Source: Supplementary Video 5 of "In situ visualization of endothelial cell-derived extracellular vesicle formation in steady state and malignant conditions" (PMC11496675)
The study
The authors use two-photon intravital microscopy through the skull bone (calvarium) of living, anaesthetised mice to film the endothelial cells lining bone marrow blood vessels, and ask whether and how these cells release large extracellular vesicles, in healthy mice and in mice with blood cancer.

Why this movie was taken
It is one of several time-lapse examples from the steady-state part of the study, with no leukaemia cells transplanted. The mouse is a Flk1-GFP reporter, in which GFP (green) is made under control of the Vegf-r2 (Flk1) gene and marks endothelial cells; the GFP is generally in the cytoplasm. Only the green channel is shown, as a single panel. Each frame is a maximum intensity projection of a z stack. An arrow labelled "Cell of interest" marks one cell at the start. The printed clock runs from 0.0 to 184.2 min; the paper gives 2–3 min between time points for this type of imaging. Scale bar 20 µm.

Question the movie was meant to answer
What does the marked endothelial cell do over about three hours; does its shape or outline change, does it release any material, and if so when and where?

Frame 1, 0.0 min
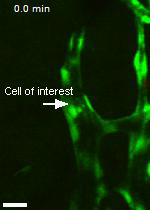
Endothelial cells line the marrow vessels of this living mouse as a single thin layer, separating flowing blood from the blood-forming tissue while letting mature cells and solutes cross. Flk1-driven GFP fills their cytoplasm, so the thick region around each nucleus, where cytoplasm collects, shines brightest, and the flattened margins appear as faint lines. Blood, haematopoietic cells and bone carry no reporter, which leaves the lumens and the marrow between vessels dark. Here the paired walls outline a vessel roughly 14–22 µm wide, joined by a cross-branch to a neighbouring vessel. That width fits a sinusoid, since calvarial sinusoids measure about 14–28 µm and arterioles only 5–9 µm (PMC7156750), but no marker here confirms it.

The marked cell lies in one wall of this vessel. Its bright, thick body tapers into a long extension along the vessel axis, although that extension could partly belong to an adjoining cell. A short, blunt lobe projects from the body toward the opposite wall. It may be a protrusion into the lumen or cytoplasm wrapping around the vessel wall; the projected z stack cannot separate these.

The experiment asks whether such a cell, without leukaemia, sheds large pieces of its cytoplasm. Released material should carry GFP and appear as a separate body. At this point the lobe is continuous with the cell, and no clear detached vesicle is visible beside it, so this is the baseline.

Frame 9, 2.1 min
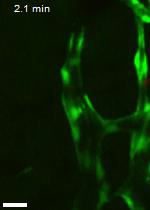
The marked endothelial cell keeps its basic form over these two minutes and releases nothing that can be recognised. Its bright body, the extension along the vessel and the blunt lobe are all still there. The lobe looks slightly more knob-like but remains joined to the body. That difference is too small to call a constriction, because the neighbouring vessels also shift slightly, probably from tissue movement or a small change in focus. A faint speck near the lobe's tip could be a thin part of the cell or of the opposite wall, so it is not evidence of a detached vesicle.

With the arrow gone, the cell's side of the vessel shows a thin margin running toward the next bright cell body, with dim GFP between this margin and the marked cell's body. This fits flattened endothelial cytoplasm spread over the curved wall, although the projection cannot show which cell owns it. The lining appears continuous here, with no sign that the cell is rounding up or detaching.

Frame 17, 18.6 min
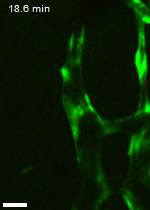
The marked endothelial cell probably moves cytoplasm from its body into the lobe that points across the vessel over these 16 minutes, without shedding any. The lobe brightens by about a quarter while the body beside it dims by about a tenth, and the lobe becomes a broader, patchy sheet. By 18.6 min faint GFP spans most of the gap to the opposite wall. The dim cytoplasm between the body and its thin outer margin does not gain GFP, so the spreading is directed across the vessel rather than outward in all directions. The change builds gradually from about 6–8 min, too slowly for a sudden rupture or pinching-off.

Actin-driven spreading around the curved wall could do this, as could a protrusion into the lumen. A depth shift may contribute: GFP further down this vessel fades and cells in the neighbouring vessel look more streaked over the same period.

The speck near the lobe's tip is no longer distinct and now lies within this hazy GFP, which favours it being thin attached cytoplasm. The patchiness could reflect folds or organelles excluding GFP, but no separate body has left the cell.

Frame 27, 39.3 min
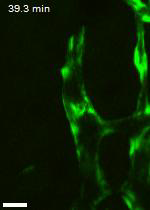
The marked endothelial cell now appears to gather cytoplasm into the part of it that crosses the vessel, still without releasing any. Between about 23 and 33 min, the body and the hazy GFP sheet extending from it condense into a brighter, knotted mass with small dark gaps, which could be folds, vacuoles or spaces between overlapping processes. The knotted mass therefore contains the body marked at the start, not just a side branch of it.

Along the wall, the former extension becomes a second bright patch about 15 µm from the mass, and a waist of weaker GFP forms between the two after about 30 min. This patch could be the other end of the same cell or a neighbour that had overlapped it. The thin outer margin also stands out again.

Actomyosin contraction could draw a flat sheet into such a mass, but this is a guess, and sharper focus at 39.3 min exaggerates the texture. GFP in the opposite wall also becomes brighter beside the mass, so the two nearly bridge the vessel; projection cannot show whether they touch.

The mass and the wall patch are still joined by dim GFP, and no free body is visible.

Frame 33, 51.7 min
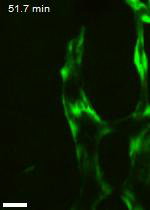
The marked endothelial cell seems to shift its cytoplasm further across the vessel, so that the transverse mass now joins the GFP of the opposite wall in projection. At 39.3 min the mass was looped around small dark gaps. These largely close by about 47 min, leaving a compact bright lump with short strands reaching the far wall. Closure within minutes favours folds or spaces between processes over stable vacuoles, though blur could also hide them.

GFP along the far wall becomes a thicker, more continuous band running toward the branch point. Cytoplasm may be flowing into a process spread along that wall, or a neighbouring cell may be thickening there; a shared cytoplasmic label cannot tell these apart. The cross-branch dims slightly, so a small focus change may contribute.

The waist between the mass and the wall-bound patch keeps thinning, to roughly a quarter of their brightness, but is not clearly broken. The former extension may be separating from the marked body, or a neighbouring cell may be becoming distinguishable as the marked body draws away from it. Nothing has been released.

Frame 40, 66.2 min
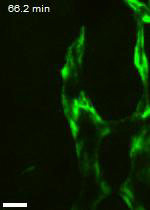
The marked endothelial cell partly restores its link to the wall-bound patch. The compact lump stretches along the vessel axis, mostly between about 56 and 62 min, and forms a limb pointing toward the patch. GFP in the waist recovers from about a quarter to nearly half of the brightness on either side. By 66.2 min GFP also runs from this limb through the lump and across to the far-wall band, so together they form an arch over a GFP-free space, probably lumen or a gap between processes. The waist is still visible, so this does not show that arch and patch are one cell.

Small dark gaps open beside the far wall from about 54 min and partly fill again. Gaps that come and go like this fit a lacy, folded margin being remodelled, probably by actin, better than fixed vacuoles, although sharper focus late in the interval exaggerates the meshwork. The thin outer margin beside the lump also gains GFP, again suggesting cytoplasm moving within the lining.

Nothing has detached; this is reshaping, not shedding.

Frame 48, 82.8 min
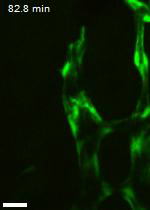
The marked endothelial cell largely holds its arch for these 16 minutes, changing mainly along its edges and releasing nothing. GFP still runs from the limb near the wall-bound patch through the former lump to the far-wall band. Such persistence argues against a brief contraction and fits either a cell wrapped partly around the wall or two overlapping cells.

The clearest change is on the side facing the thin outer margin, where the lump gains a short spur. It is faint at about 74 min and distinct by 81–83 min, while the junction with the wall-bound patch becomes more jagged and, by 82.8 min, fuller. The cell is probably extending a small actin-driven process or ruffle at the spur, although a fold turning edge-on would look similar. The fine gaps at the arch's apex blur and partly reappear, so their changes may be focus rather than remodelling.

The next bright cell body along this wall lengthens from a rounded to an oblique shape, so subtle reshaping or tilting is not unique to the marked cell. The small knob at the apex stays attached.

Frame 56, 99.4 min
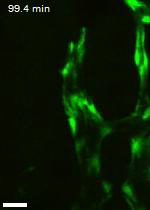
The marked endothelial cell appears to shift cytoplasm out of its limb and into a broader sheet at the top of the arch. At about 89–91 min the limb and the wall-bound patch are more evenly joined than at any time in the past half hour, so some cytoplasm could also be passing toward the patch. From about 91 min the limb breaks into fine, dim streaks. By 93–99 min the apex is thicker and flatter, reaching toward the thin outer margin and absorbing the spur and most of the small knob. That makes the spur more likely an early part of this spreading than a lasting protrusion, and the knob was not a vesicle about to bud off.

The wall-bound patch is left as a short, bright oval about 12 µm long, joined to the apex only by thin, streaky GFP, while the far-wall band concentrates into its own bright segment. These could be thick regions of one stretched cell or overlapping cells; the second reading gains some support. Fine strands now hang from the arch into the dark space, probably folds or small processes. Other cells also change in sharpness, so focus may contribute. No free body appears.

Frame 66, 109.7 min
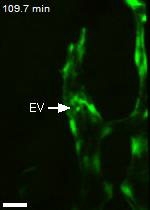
The marked endothelial cell now appears to shed a piece of its cytoplasm, the first convincing candidate for release in this movie. At 103.5 min the authors label a bleb at the arch's apex, where the sheet has become lumpy and bulges from its inner edge. At 105.6 and 107.6 min this bulge is a bright knob still broadly joined to the arch. By 109.7 min a GFP-positive spot about 2.5–3 µm wide, labelled EV, lies beside the arch across a narrow dark gap, about 3 µm beyond where the knob had been. The separation therefore appears within one time point of about 2 min, after slow remodelling.

Cortical contraction could push out such a bleb and its neck then be severed, but neither step is resolved. The gap keeps roughly half the brightness of the bodies on either side, well above the lumen, so a thin tether or cytoplasm behind it remains likely. The arch stays bright and has not broken up, although blebbing alone could also mark early apoptosis. The streaky limb also fades, perhaps through a depth shift. The inner-edge strands I called folds at 99.4 min may have included the bleb's beginnings. Whether the vesicle lies in the lumen cannot be told.

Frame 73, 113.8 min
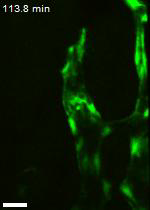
The marked endothelial cell keeps its shed piece close by. The vesicle stays within a few micrometres of the arch's inner edge for these 4 minutes, holding a width of about 3 µm. It brightens by about a quarter, but the arch's apex brightens by nearly as much, so focus explains much of that. Its retained GFP is compatible with a sealed membrane around cytoplasm, since a ruptured fragment should lose soluble GFP quickly, or with a remaining connection to the cell.

Separation may not have been complete at 109.7 min. At 111.8 min faint GFP curves around the dark gap and seems to link the vesicle to the arch, whereas by 113.8 min the link is weaker, though not gone. A thin tether was probably present and may persist below resolution. Blood in calvarial sinusoids moves at about 0.2 mm/s (PMC7156750) and would carry a free body out of view within a second or so. The vesicle is therefore probably tethered, stuck to the wall, or sheltered from flow, perhaps on the tissue side.

The arch remains bright and continuous, and the thin outer margin is again visible running to the wall-bound patch. The cell has therefore lost at most a small volume, with no sign of collapse.

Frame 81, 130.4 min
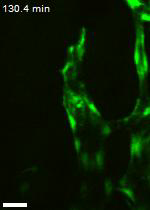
The marked endothelial cell and its shed piece come back together in projection, which makes the release look less final than it did at 113.8 min. The vesicle is still a distinct spot at 115.9 min. It then closes on the arch's apex step by step, covering about 3 µm by 122 min, and by 124 min it forms one compact lump with the apex. A steady approach of this kind fits a piece pulled back along a tether, or covered by a spreading apex, much better than a vesicle washed away unseen. No free body appears elsewhere in the vessel.

The spot can be made out, sometimes barely, as a second bright point on the lump's inner edge through 128 min. As the lump loosens into a mottled mesh, it stands out again as a bright knob at 130.4 min, only 1–2 µm back from the apex. It is therefore probably the same piece, still held by the cell, although a new bleb at this site cannot be excluded. A darker line now separates the apex from the far-wall band, so the arch is less continuous and overlapping cells become more plausible. The wall-bound patch stays bright and elongated, but because it may belong to another cell it does not show that the marked cell is healthy.

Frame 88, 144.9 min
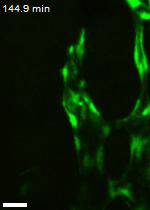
The marked endothelial cell keeps a small, GFP-rich knob at the arch's inner edge for these 14 minutes, and the knob again comes close to separating. At 132.4–136.5 min it stands apart from the apex across a gap at least as dark as the one beside the labelled vesicle at 109.7 min, apart from one frame in which the area blurs. By 138.7–140.8 min it merges with the mesh again, it reappears by 143 min, and at 144.9 min it sits at the end of a short strand running from the apex. Repeated parting and rejoining at nearly one site fits a tethered or stalked bleb better than a body free in flowing blood. It is probably the piece seen at 109.7 min, but a fresh bleb could look the same.

From about 134 min, a thin strand hangs from the apex beside the far-wall band, probably a fold or fine process. The wall-bound patch broadens slightly, from about 4 to 5 µm, without shortening, and the next cell along this wall becomes compact. Slight drift of the tissue or a shared tilt is possible.

On the arch's opposite side, a faint spot already present at 130.4 min becomes more distinct but barely moves. It could be a stuck vesicle or part of the vessel wall; no budding is seen.

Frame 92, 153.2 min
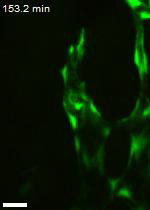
The marked endothelial cell appears to gather cytoplasm from the arch's apex into its inner edge, with no new release. The diffuse apical GFP shifts inward by about 149 min, and by 151–153 min it forms a compact, bright lump roughly 5–8 µm across where the small knob had been. This growth in place suggests that the knob was continuous with the cell or has been absorbed by it. Local actomyosin contraction or folding could do this, and the lump could precede another bleb, but no neck or gap sets it apart.

Behind the lump, GFP now curls around a dimmer centre, probably a folded sheet or a gap between processes; a vacuole is also possible.

The spot on the arch's opposite side gains a visible stalk to the far-wall band at 149–151 min. This weakens my suggestion of a stuck vesicle and favours the tip of a process or part of the wall. The wall-bound patch hardly changes, so the reshaping stays within the transverse part that descends from the marked body.

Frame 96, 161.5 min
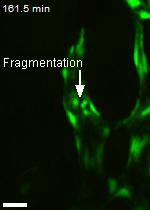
The marked endothelial cell now appears to break up its arch, which the authors label "Fragmentation" at 161.5 min. The compact lump does not bud as I suggested. By 155 min it stretches across the vessel, by 157 min it thins to a curved strand with GFP concentrated at its far-wall end, and by 159 min it is beaded. At 161.5 min a dark gap 2–3 µm wide separates a lone piece near the thin outer margin from a cluster of bright pieces, looped around a dark hole, beside the far-wall band.

Cytoplasm was probably drawn toward both ends until the bridge became too thin or severed; tension or cytoskeletal collapse could do this. The pieces keep their GFP, which argues against lysis, but thin connections could remain.

Apoptosis is possible: in dying monocytes, beaded strands break into bodies that still hold cytoplasmic GFP (PMC4490561). The arch that is breaking carries the body marked at the start, so this may be disassembly of the marked cell itself. The wall-bound patch stays bright and intact, and it could be a surviving part of the same cell or a healthy neighbour. No nuclear or death marker is shown to decide. No piece visibly leaves the site.

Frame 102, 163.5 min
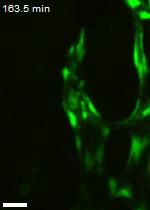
The marked endothelial cell's arch stays broken two minutes on, and its pieces change differently, which supports a real disruption over a one-frame lapse in focus. The lone piece near the thin outer margin spreads into a broader, dimmer, mottled patch. Its cytoplasm could be flattening into a sheet, or GFP could be leaking through a damaged membrane; a depth shift is also possible, but the wall-bound bright patch beside it does not dim, so dimming is not general.

Beside the far-wall band, the loop around the dark hole opens into a narrow strand ending in a bright knob on the lumen-facing side. The hole was therefore probably a space between processes rather than a vacuole. The knob could become a vesicle, but still appears joined to its strand.

A small, faint spot lies beyond the band's tip, toward the next cell along the vessel. The label's arrow covered this place at 161.5 min, and a stalked spot was noted on that side earlier, so it cannot be counted as newly released.

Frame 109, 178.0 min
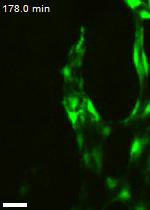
The marked endothelial cell's broken arch first rounds up into small bodies, then gives way to larger, compact masses. By 167.7 min the strand that carried the knob has been replaced by two GFP-rich spots, roughly 2 and 4 µm wide. Cortical tension may have beaded the strand into vesicles, though thin links could persist and the larger spot often touches the far-wall band. They stay between the walls for about 8 minutes, so they are probably tethered or sheltered from flow.

By 178.0 min neither spot is distinct. The far-wall band has thickened and gained a hooked end, while the wall-bound patch has broadened into a triangle nearly twice as wide as ten minutes before, with a thin process toward the middle. The spots may have been reabsorbed, taken up by these neighbouring masses, flattened, or lost between time points; no departure is visible.

The outer-margin piece is compact and bright again. Sharper focus contributes, and other cells brighten too, but this weakens my suggestion of GFP leakage at 163.5 min. The wall-bound patch shows no sign of lysis, so the break-up stays confined to the transverse part, which is what became of the marked body.

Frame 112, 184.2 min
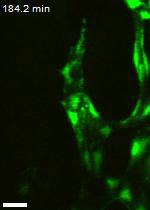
The marked endothelial cell ends the movie with its transverse part still breaking into small pieces. By 180.1 min the hooked end of the far-wall band has given way to beaded GFP around a dark gap. At 182.2 min bright dots cluster at the band's tip, and by 184.2 min two compact spots, about 2–3 µm wide, lie between the band and the outer-margin piece. Thin strands probably beaded into vesicles, but the spots could be attached knots or autofluorescent granules, and neither leaves the site.

Over them, a faint rim joins the outer-margin piece to the band, so the break labelled at 161.5 min was probably incomplete or has partly resealed. The next cell along this wall also opens from a compact body into a crescent, so reshaping is not unique to the marked cell.

The wall-bound patch stays broad and bright, about 12 by 7 µm. It developed from the extension below the marked body rather than from the body itself, so it does not prove that the marked cell survives. Overall, the movie supports local shedding, with the best candidate at 109.7 min, followed by break-up of the marked body's transverse part. Partial shedding and death of that cell both remain possible, and the vesicles' destination is unseen.

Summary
Endothelial cells form the thin lining of marrow vessels, probably sinusoids here, and cytoplasmic Flk1-driven GFP reveals their thick regions and larger processes. The marked cell moved cytoplasm from its body into a lobe crossing the vessel by 18.6 min, gathered both into a knotted mass by 39.3 min, and by 66.2 min formed an arch reaching the far-wall band. A waist of weak GFP meanwhile set this mass apart from the former extension along the wall, which became a separate bright patch. From about 91 min cytoplasm shifted toward the arch's apex. A bleb labelled at 103.5 min was still joined at 107.6 min and became an apparently separate vesicle, 2.5–3 µm wide, by 109.7 min. It stayed beside the cell, drew back about 3 µm to merge with the apex by 124 min, and a knob at the same site parted and rejoined again at 132–141 min. A compact lump at 153.2 min then stretched, beaded and broke at 161.5 min. Small bodies appeared by 167.7 min and again at 184.2 min, while the wall-bound patch stayed bright and widened. Actomyosin contraction and membrane tension probably drove this, but neither was imaged. Focus changes and possible overlap of cells limit the reading.

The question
The movie answers this partly. Over three hours the cell's outline clearly changes: a body with a blunt lobe (0.0 min) becomes a vessel-spanning arch (51.7–99.4 min), and the arch later fragments (161.5 min). Release is best supported from 107.6 to 113.8 min, when a bleb on the arch's inner edge becomes a spot across a dark gap. The gap never loses all its GFP, a faint link shows at 111.8 min, and the spot rejoins the cell, so complete separation is unproven. The pieces at 161.5–167.7 and 184.2 min suggest further shedding but could be attached. No piece is seen leaving, and the projection cannot show whether material enters blood or marrow.

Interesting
The candidate vesicle stayed within micrometres of its parent, rejoined it gradually, and a knob at that site separated again some 20 min later. Blood in calvarial sinusoids moves at about 0.2 mm/s (PMC7156750), so a body free in flow would vanish between time points. A tether or shelter on the tissue side is likely; I am fairly sure of the persistence, unsure of the cause. In another recording from this study, a vesicle labelled as trafficking creeps along a vessel at only about 3 µm/min, so slow movement by itself does not rule out release. Plasma dextran, a membrane reporter and faster unprojected stacks would test this.

The part that fragmented is the part that began as the marked body, while the patch that stayed bright began as the extension below it. One cell may shed a region and survive in that patch, or the marked cell may be dying beside a healthy neighbour. The study's companion recording described as showing apoptotic cell-like morphologies also shows clusters of small bodies that stay near the parent cells, so retained pieces do not exclude death. Confidence is low to moderate. Sparse multicolour labelling, a nuclear marker, and annexin V or a caspase reporter would separate these.

The wall of the cross-branch, a continuous GFP line at 0.0 min, is thin by 51.7 min and visible mainly near the neighbouring vessel at 153.2 and 184.2 min, while nearby cells also change shape. The lining may be remodelling more widely, perhaps with a margin retracting, but depth drift or bleaching could explain the fading; confidence is low. Junction labelling, dextran leakage and drift-corrected stacks would test it.

